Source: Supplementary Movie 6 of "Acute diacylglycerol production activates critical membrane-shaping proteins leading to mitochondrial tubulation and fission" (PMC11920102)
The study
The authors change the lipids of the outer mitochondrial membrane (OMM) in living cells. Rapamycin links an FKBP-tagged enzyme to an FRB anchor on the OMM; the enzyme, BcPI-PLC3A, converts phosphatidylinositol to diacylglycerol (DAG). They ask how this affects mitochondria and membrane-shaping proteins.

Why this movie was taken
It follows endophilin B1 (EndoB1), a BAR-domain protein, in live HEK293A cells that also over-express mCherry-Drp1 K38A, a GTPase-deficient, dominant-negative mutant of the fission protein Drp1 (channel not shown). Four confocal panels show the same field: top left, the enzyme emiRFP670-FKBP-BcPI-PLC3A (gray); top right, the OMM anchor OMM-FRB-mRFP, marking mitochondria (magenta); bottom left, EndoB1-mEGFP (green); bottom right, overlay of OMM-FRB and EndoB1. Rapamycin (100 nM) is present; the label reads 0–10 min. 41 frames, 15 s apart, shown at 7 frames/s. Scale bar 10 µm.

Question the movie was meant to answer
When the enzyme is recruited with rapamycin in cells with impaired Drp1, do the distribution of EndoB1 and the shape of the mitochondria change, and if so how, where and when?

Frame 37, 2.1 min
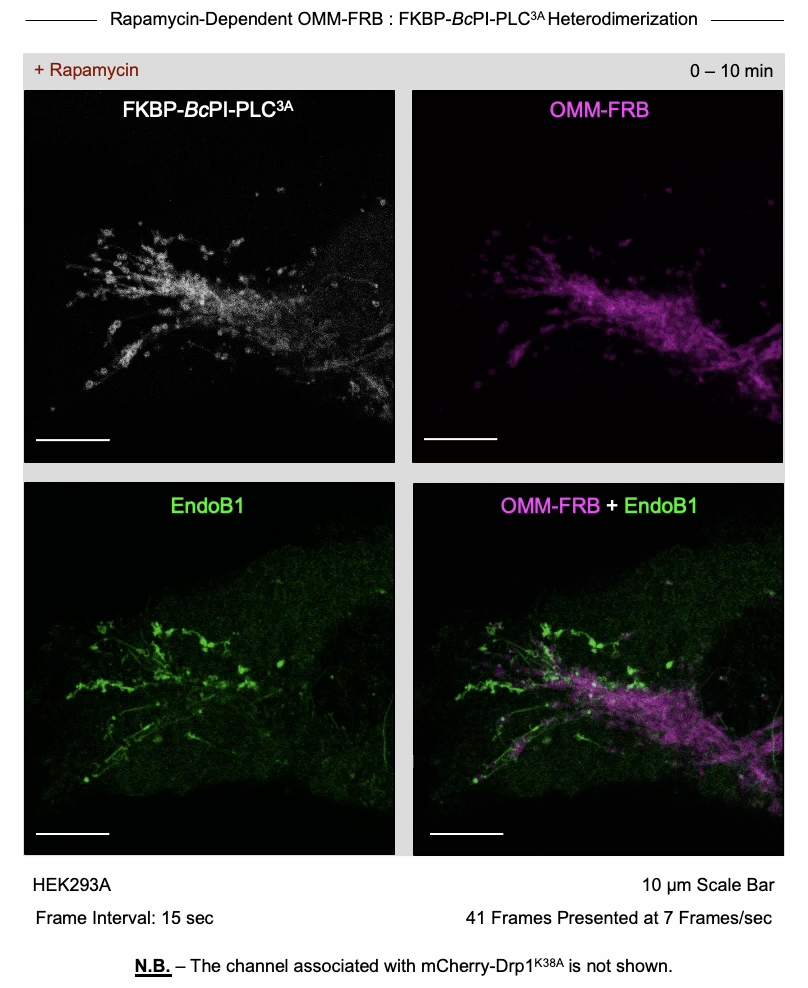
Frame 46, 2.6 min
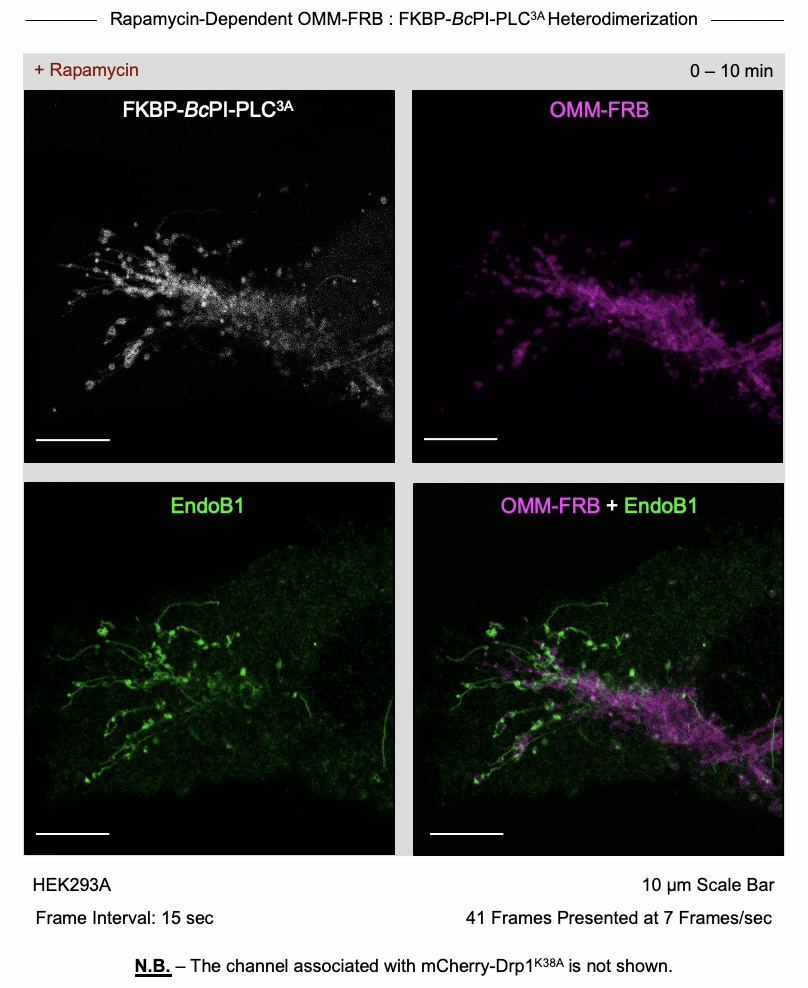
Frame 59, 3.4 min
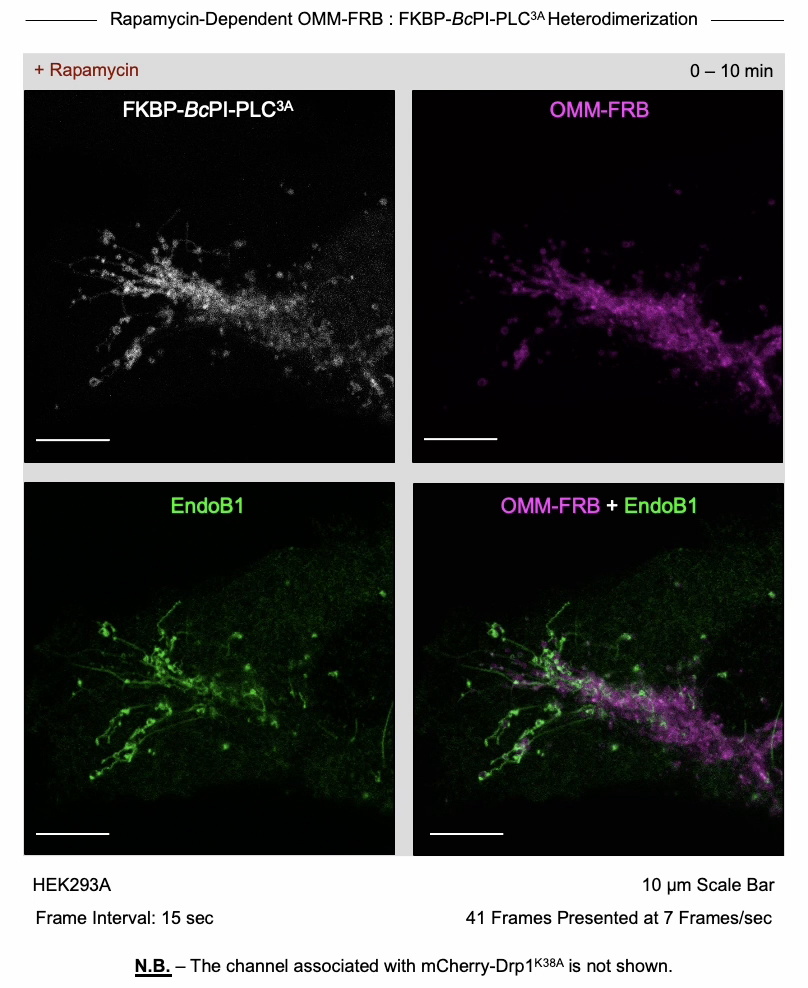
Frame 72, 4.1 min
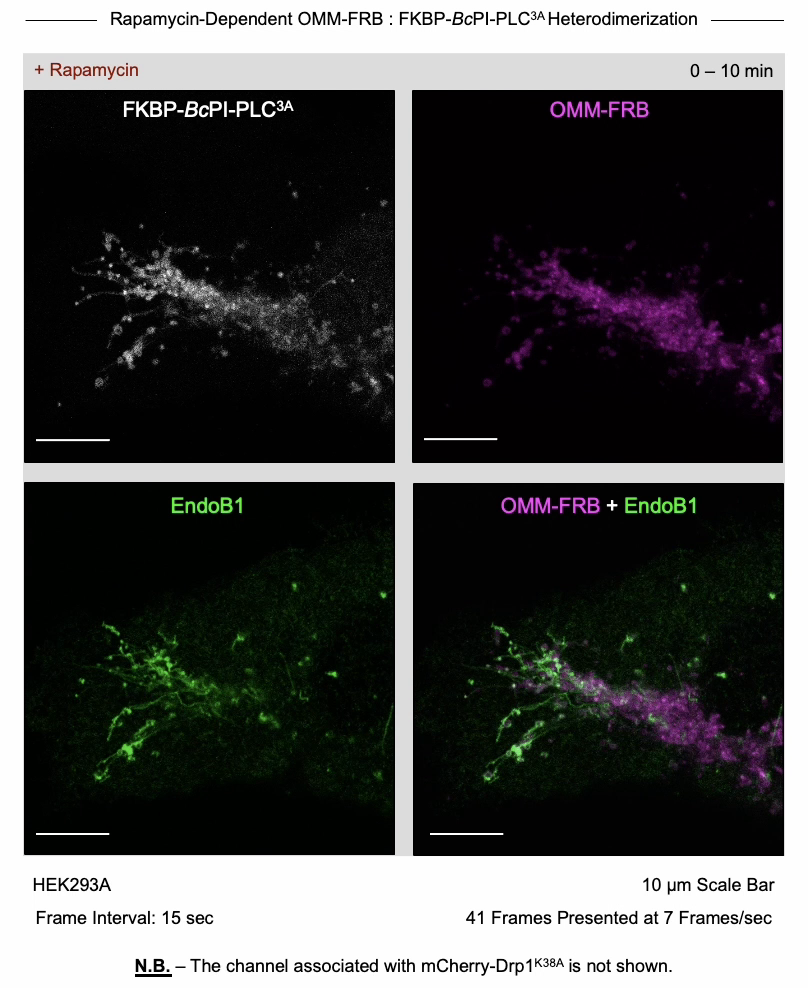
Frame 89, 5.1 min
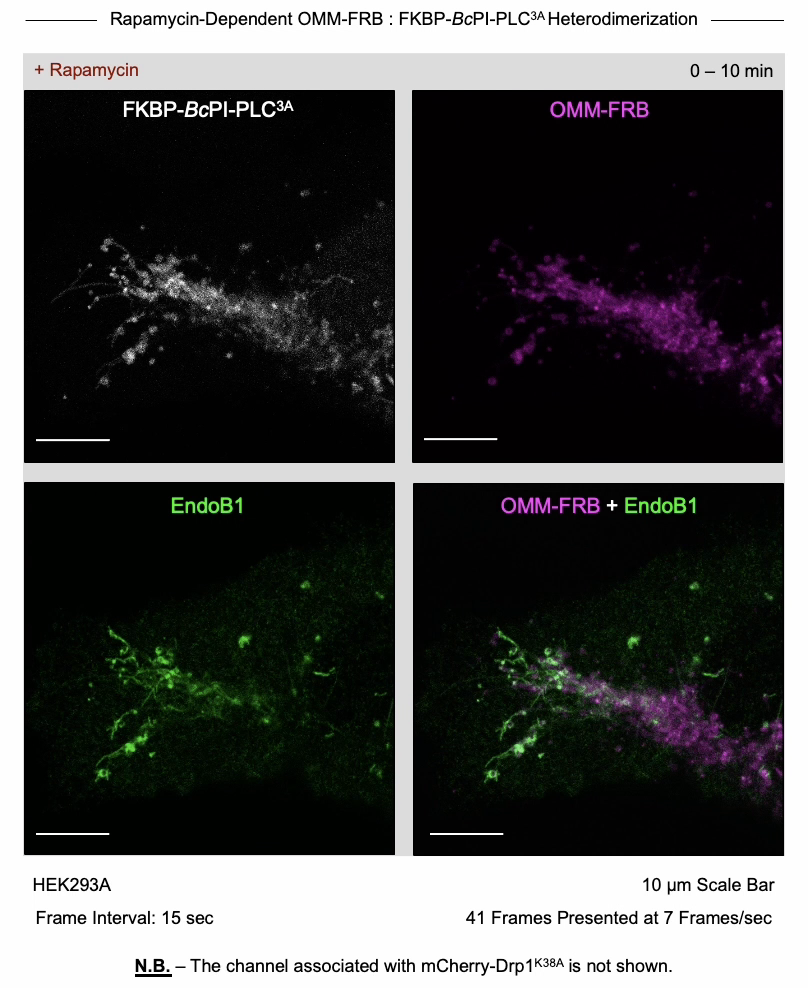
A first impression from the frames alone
Rounding may free the outer membrane that supplies the EndoB1 tubules: the terminal body shrinks from a hollow ring to a compact dot as a tubule about 10 µm long grows. Seen: FKBP-BcPI-PLC3A outlines the terminal body as a clear hollow ring from about 2.1 to 4.6 min. By about 6.2 min the body is a small, compact spot, and a thread carrying EndoB1 and enzyme extends from it. Other long threads (2.6 min) likewise appear only after tubules have begun to round. Geometry: a tubule that rounds at constant volume must lose surface area. With assumed dimensions (0.3 µm wide, 5 µm long), the surplus is about 2 µm², enough for roughly 10 µm of a 60 nm tubule. Inference: rounding may create slack outer membrane, which EndoB1 and motors turn into tubules. This would link the two phenotypes and explain why tubulation follows rounding and why the threads carry little anchor signal. Volume loss or focal drift could also shrink the ring.

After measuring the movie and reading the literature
Swollen mitochondrion collapses as a membrane thread grows
In one of five mitochondrial bodies followed in one cell, a ring coated with a membrane-bending protein collapsed to a compact dot while a thread about 10 µm long grew beside it, but neither fluorescence nor geometry shows that rounding supplied the thread's membrane.

The tests that would decide the cause (matrix and inner-membrane markers, z-stacks over time, EndoB1 or motor perturbation) cannot be run on these files, and the one budget test possible went against the proposed mechanism.

The event itself is real, in 1 of 5 bodies measured in one cell. The terminal body of the lower strand is a hollow enzyme-coated ring until about 5.5 min and a compact dot by 6.25-6.75 min, while a thread of about 10 µm grows along the lower cell edge between 5.75 and 7.0 min. A shell fit gives a radius falling from 0.50 to about 0.35 µm, the latter near the resolution limit. Focus is unlikely: peak enzyme brightness rises, a nearby ring keeps its width through 6.75 min, and panel sharpness is steady.

The mechanism fares poorly. The body had rounded by 1.75 min, four minutes before this thread. Rounding a tube at constant volume releases surface, but a sphere that then shrinks must lose volume, here roughly two thirds by the fit. The thread carries about a third as much enzyme as the body, yet body enzyme does not fall (5458±792 to 5878±228). The anchor does fall by about 25%, so a modest transfer is not excluded. The body does not re-expand after the thread retracts. By 7.25-7.75 min the thread joins a neighbouring bead. EndoB1 ridges rise while rounding is still under way, and threads do carry some anchor.

In this body EndoB1 tracks the collapse: it climbs more than fourfold to a peak at 6.0 min, spurs make the body star-shaped beforehand, and it falls as the thread retracts. But EndoB1 is not sufficient: two other EndoB1-bearing bodies here did not collapse, and EndoB1-bright rings in Movie 8 stay hollow. Full repeats number 0 of 2 testable movies; Movie 8 offers one partial likeness without an established starting ring. EndoB1-driven compaction is an inference from one body.

The source paper reports EndoB1 tubulation, swelling and, in vitro, tubules that coil into bright stubs; I found no mention of collapse or a membrane budget. Fig. 6 and Supplementary Fig. 9 show this cell. The nearest paper, PMC10998583, already couples tubule extraction to body shape, in the opposite causal order, with outer-membrane-only tubules. EndoB1 permeabilises liposomes. What remains is a single-body case of a known kind of coupling, with a possibly new persistent collapse.

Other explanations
1) First reader's model: constant-volume rounding frees slack membrane that becomes the thread (about 12%). For: apparent area loss about 1.6 µm², against about 1.0 µm² for 10 µm of tube at the paper's 15.5 nm radius; anchor falls about 25%. Against: the body was round at 1.75 min, four minutes earlier; a shrinking sphere must lose volume; body enzyme does not fall though the thread holds about a third as much; EndoB1 ridges rise at 1.5-1.75 min while rounding is still under way (OMM ridge length 109, 98, 81 at 1.5, 1.75, 2.0 min).

2) Tubule drags membrane from the body, which loses volume; reverse causality (about 25%). For: timing; anchor loss. Against: no re-expansion after retraction, no enzyme loss. A modest transfer could hide in noise and in the modelled rise in optical-section capture (about 0.79 to 0.89).

3) Matrix shrinkage or EndoB1-driven permeabilisation, thread coincidental (about 16%). EndoB1 permeabilises cardiolipin liposomes. With one event and a thread rooted partly at another bead, coincidence cannot be excluded.

4) Focus or bleaching (about 7%). Against: peak enzyme brightness rises about twofold with total held; B2 keeps its width of about 0.6 µm through 6.75 min (it narrows to 0.53 at 7.0-7.5); panel sharpness is steady. No z-stack exists to close this.

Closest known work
Nearest: PMC10998583 (opened, passages). Tensile force pulls thin tubules from mitochondria, including outer-membrane-only segments; as a tubule drags membrane away, the body becomes more spherical by volume conservation under decreasing area; some tubules retract. Same: body-tubule area coupling. Differs: opposite causal order, no EndoB1 or DAG, no ring-to-dot collapse in the passages read. Left as new: one EndoB1-loaded body losing apparent volume and staying compact. PMC11920102 (source, opened): same tubules and swelling, no collapse or area analysis found. PMC11799418 (opened, passages): EndoB1 tubulates and permeabilises cardiolipin liposomes, in vitro. PMC7478960 (KIF5B-driven mitochondrial tubulation) and PMC13627768 (pearling review): search-result abstracts only.

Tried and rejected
An automatic straight path for thread length failed on the enzyme channel and was replaced by hand-placed waypoints with an offset-path null. Its nulls were mostly negative, so thread signal has a bias of several hundred units in the enzyme channel. Skeleton-length timing is coarse. The Movie 8 body before about 7.25 min may be another object (position jump), so no size change is claimed there. Frames for Movies 7 and 8 were taken at nominal spacing and some repeat. A later rise in body enzyme at 8.25-9.25 min probably reflects a second bead docking.

